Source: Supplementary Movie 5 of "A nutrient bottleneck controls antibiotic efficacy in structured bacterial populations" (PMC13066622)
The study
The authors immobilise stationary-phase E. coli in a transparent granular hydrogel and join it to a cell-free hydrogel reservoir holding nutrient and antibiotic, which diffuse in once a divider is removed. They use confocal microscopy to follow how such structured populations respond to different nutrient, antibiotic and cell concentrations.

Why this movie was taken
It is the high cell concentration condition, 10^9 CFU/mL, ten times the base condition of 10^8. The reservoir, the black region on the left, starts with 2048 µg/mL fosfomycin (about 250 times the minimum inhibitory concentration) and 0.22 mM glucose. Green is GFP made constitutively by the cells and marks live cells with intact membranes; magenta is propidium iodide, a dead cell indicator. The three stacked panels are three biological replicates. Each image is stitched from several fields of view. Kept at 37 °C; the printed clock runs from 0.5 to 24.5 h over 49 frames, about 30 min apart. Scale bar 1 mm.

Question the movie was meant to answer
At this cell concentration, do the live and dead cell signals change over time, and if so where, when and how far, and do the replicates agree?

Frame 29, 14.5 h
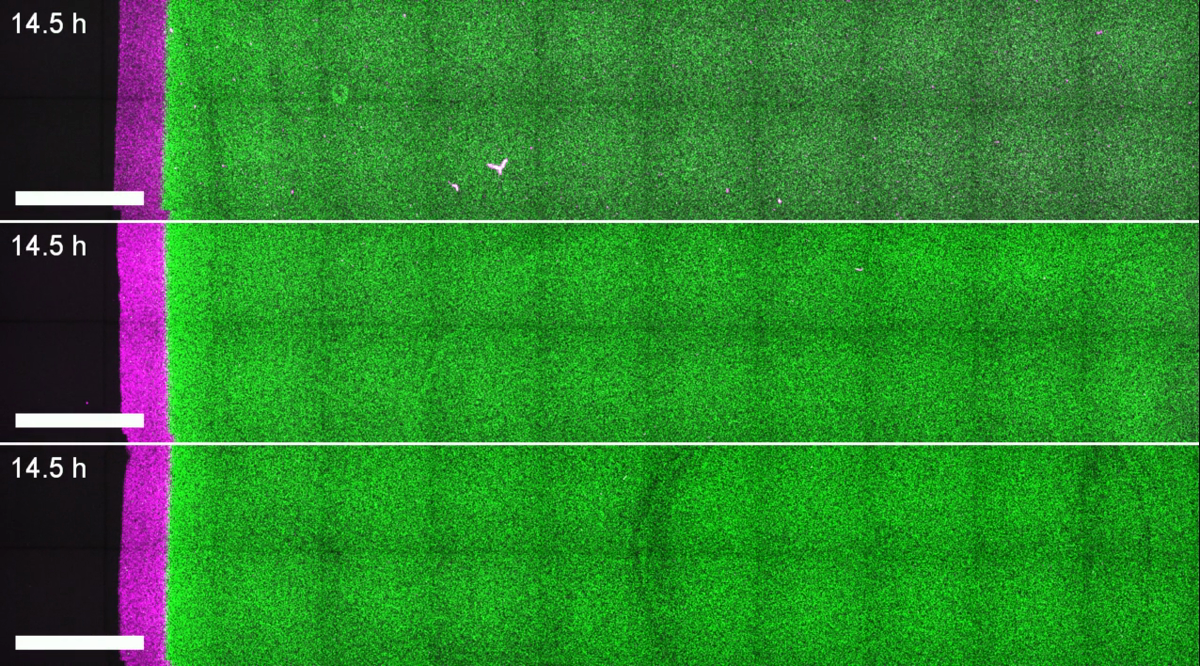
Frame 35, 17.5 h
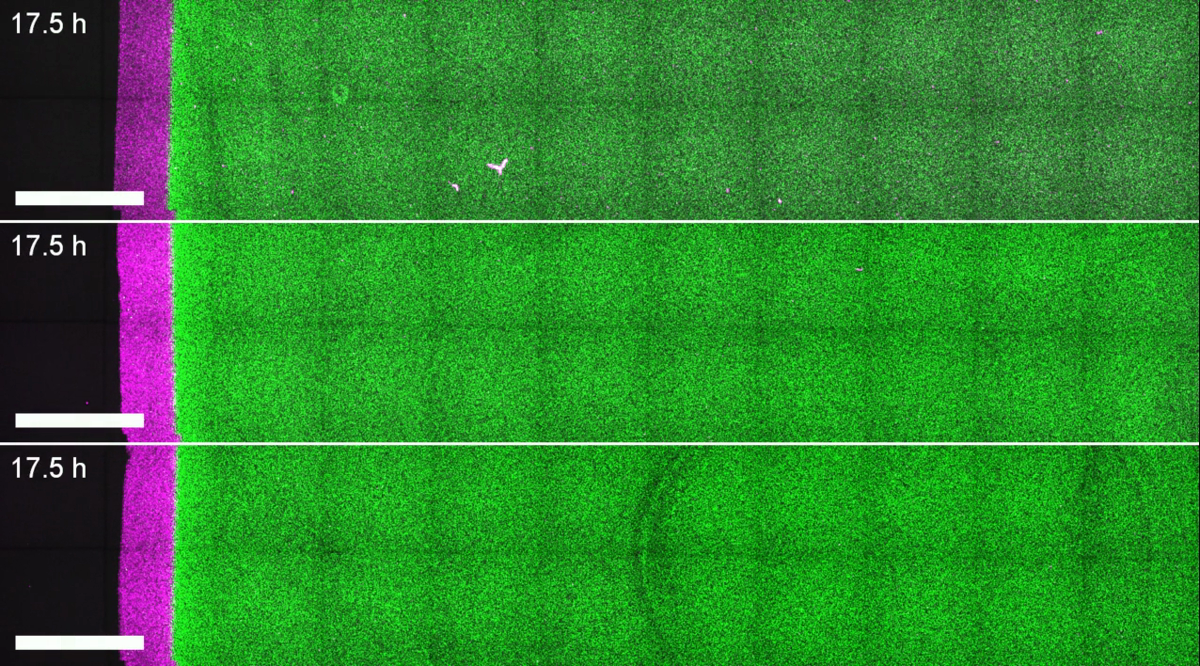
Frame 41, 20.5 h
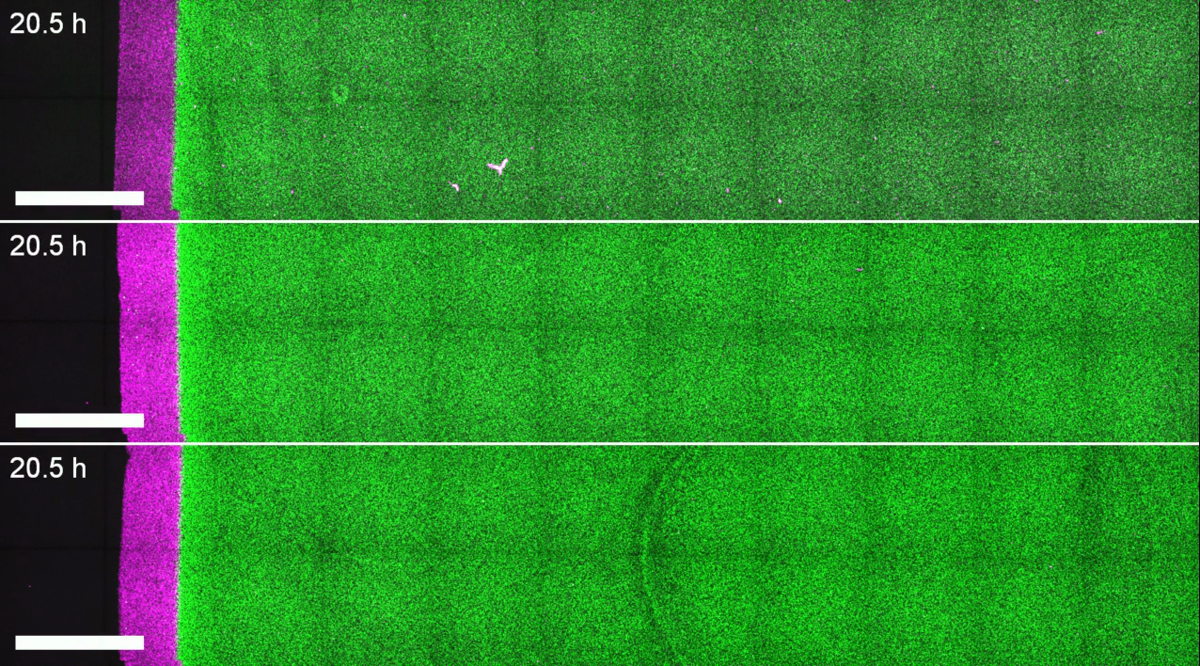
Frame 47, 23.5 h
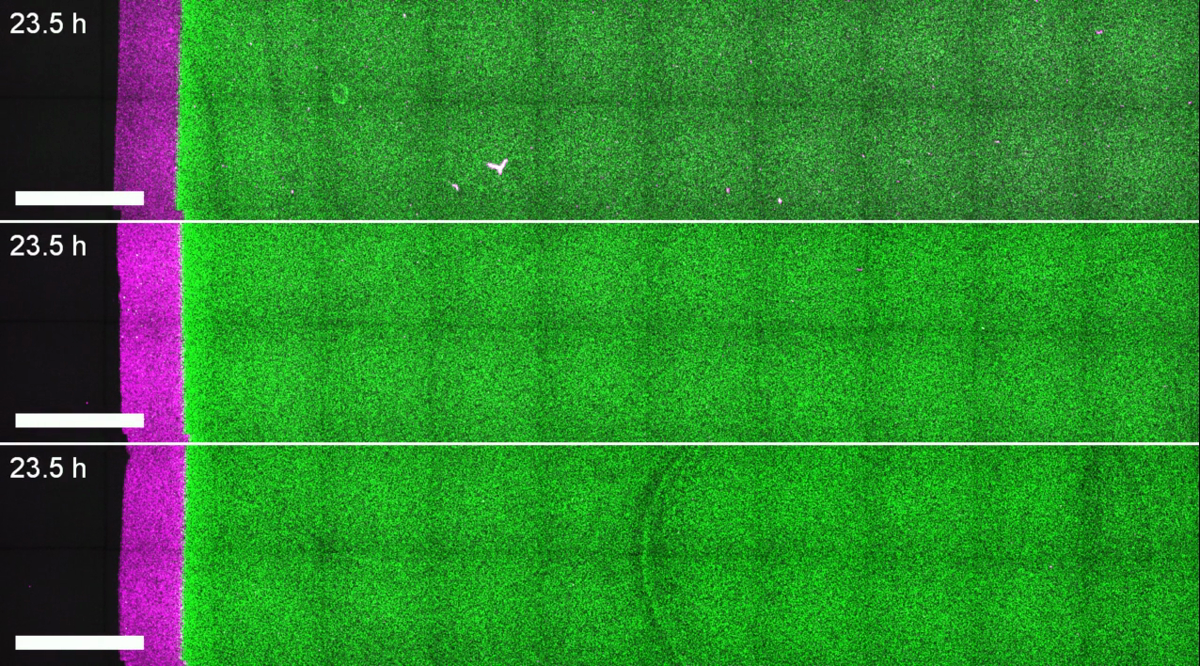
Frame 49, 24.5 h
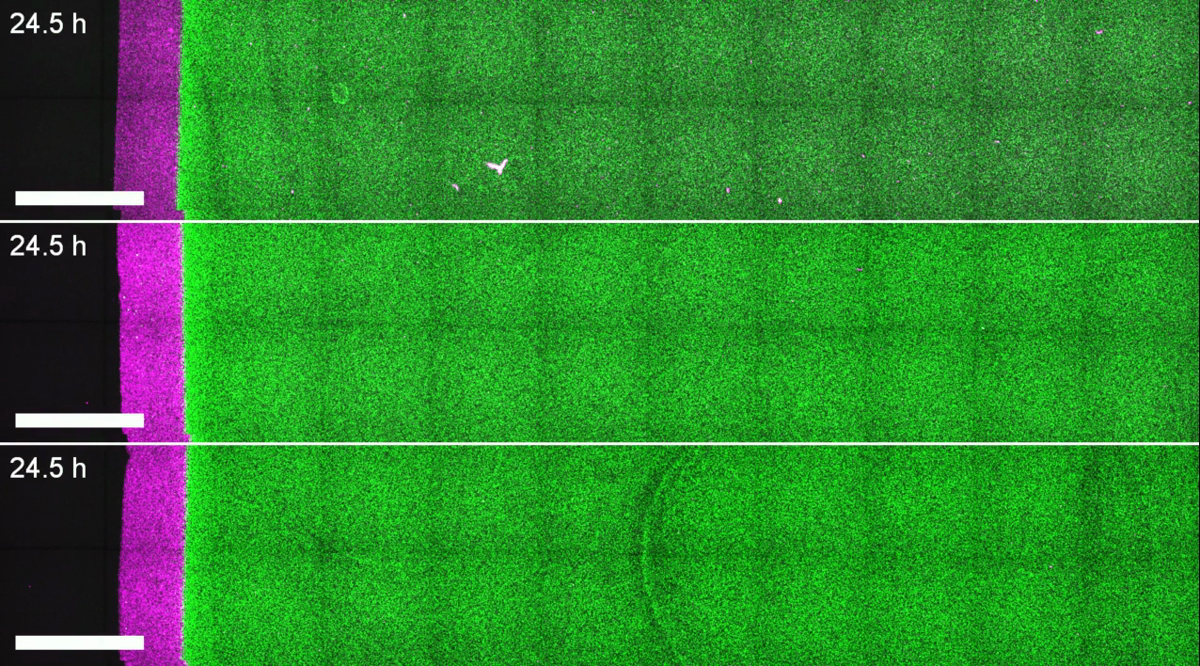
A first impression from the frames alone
Rare GFP-positive pinpoints appear in the dead band hours after local killing, and most persist and brighten. Seen: the outer band lost GFP by about 4 to 6 h, yet fixed GFP pinpoints emerge there from about 13 h, reach about ten, and several brighten to the end while one vanishes. The third replicate has one or two and the first almost none. Inference: a late waker that was still sensitive should die soon after waking. Spots that brighten for up to 11 h suggest tolerant, heteroresistant or mutant survivors fed by glucose passing through a zone without competitors. The vanished spot could be a late waker that died. The appearance mostly in one replicate would fit a chance founder event.

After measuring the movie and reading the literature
Late-brightening green specks in an antibiotic-killed layer
In one of three replicates, 13 isolated green specks slowly brighten inside a bacterial layer already killed by a very high fosfomycin dose; 8 are still bright at the end, 2 have dimmed and 3 have gone out, but the movie cannot tell tolerant cells from slow resistant ones.

What could not be tested comes first. Cells are not resolved at 7.9 um per pixel, nothing was plated, and PI at single spots is poorly readable in compressed video. Whether the specks are tolerant cells, resistant clones or brightening bodies that do not divide is therefore inference.

What is seen is solid for one replicate. Fosfomycin kills E. coli that receive glucose, and a narrow band by the reservoir dies early. In replicate 2, within gel dead by frame 19, 13 green spots rise slowly from background; the time-reversed movie gives only 3. The other two replicates give 2 against 2 and 4 against 5. Inverted-contrast controls are empty. Rises start around frames 17-24, earlier than first reported.

Of the 13, 8 still hold at least 70% of their peak at the end, 2 have dimmed and 3 are lost, each dropping by half or more within two frames and at unrelated times. None rises that fast. One extra spot, outside the detection window, vanished in a single frame. Slow rise and sudden loss is the order expected of growth followed by rupture. But a PI gain at dimming is clear in only 1 of 5 dimming spots, so rupture is not shown.

Drift was the strongest rival. The dead-cell pattern does wander, and in Movies 2-4 no panel of 9 has more appearing than disappearing spots. Yet over these frames replicate 2 is the least altered replicate (correlation 0.86 against 0.64 and 0.47), and panels that clearly move show many abrupt rises, unlike the 0 of 13 here. Drift is weakened, not excluded.

Resistance is also open. Fitted brightening rates overlap ordinary growth and most spots persist. Against it, six measured spots never clearly widen, whereas five measured colonies in Movie 9, at 64 ug/mL and more glucose, spread over roughly 100-250 pixels. Low glucose could explain that difference. My preferred reading, late-waking or tolerant cells, is about even odds.

The paper reports regrowth behind the front only at 64 and 16 ug/mL. For this condition it shows front position and averaged GFP, and the review file states that higher doses clear the population. Persisters that grow in distorted shapes under ampicillin are known, as is bulk regrowth after fosfomycin. What remains new is small: late green specks at 2048 ug/mL in one replicate. High-resolution imaging of the band with plating would decide.

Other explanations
(a) Resistant or heteroresistant growth kept small by low glucose, about 25%. For: 8 of 13 persist, growth-like rates, separate biological cultures could give a jackpot in one. Against: the paper's profile puts the most resistant cells near 100 ug/mL against an inferred 1,000 ug/mL or more in the band; plateaus; 3 of 13 lost. (b) Slow movement of the imaged plane or gel bringing pre-existing bright objects into three slices, about 20%. For: in Movies 2-4 spots appear and disappear without excess, some panels with strong pattern change (Movie 2 rep 3: 71 appear, 83 reversed, start-end correlation 0.24); in this movie the pattern also changes transiently (replicate 2 G correlation to frame 27 down to 0.58); with thresholds from frame 23 the excess was weaker (11/9/4 against 6/4/1). Against: over frames 19-49 replicate 2 is the least changed of the three (0.86, against 0.64 and 0.47) yet has the spots; moving panels give many abrupt rises (27 of 71, 29 of 137) while replicate 2 has 0 of 13; spots rise while four-frame correlation is 0.95-0.99. (c) Debris, autofluorescence, noise or compression, about 5%: negative controls are empty and rises last hours.

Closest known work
Nearest: PMC13066622 (source, opened): survivors growing in the wake of the front in the same gel and drug; differs by lower dose, more glucose, large lasting colonies. Left as new: small late-brightening spots at 2048 ug/mL, one replicate. PMC12074638 (opened, passages): single E. coli persisters under ampicillin, some growing with L-form-like shapes, stationary-phase sampling raising non-growing survivors; differs by drug, microchambers and no dead zone. PMC12993851 (opened, passages): bulk regrowth after fosfomycin in metabolic knockdowns, subpopulations at 128-192 ug/mL; differs by strain, dose and no imaging of single spots in the passages read.

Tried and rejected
Naive counts across movies failed because 10^8 fields are speckled with steady spots. Forward-only emergence counts suggested spots in Movies 2-4, but time reversal removed the excess. My first PI comparison (before appearance against after loss) favoured PI gain in three of four losses; the proper comparison around the dimming supports it clearly in only one of five, so that claim is withdrawn. My first statement that replicate 1 drifts little held only until about frame 43. Movie 4 replicate 1 has 43 appearing spots, 26 later lost, 14 abruptly and none rising abruptly, which resembles the pattern here, but 164 reversed detections and a fading speckled field leave it uninterpretable. Brightness against Movie 9 was not compared because display, slices and depth differ. The first detection script gave no output.

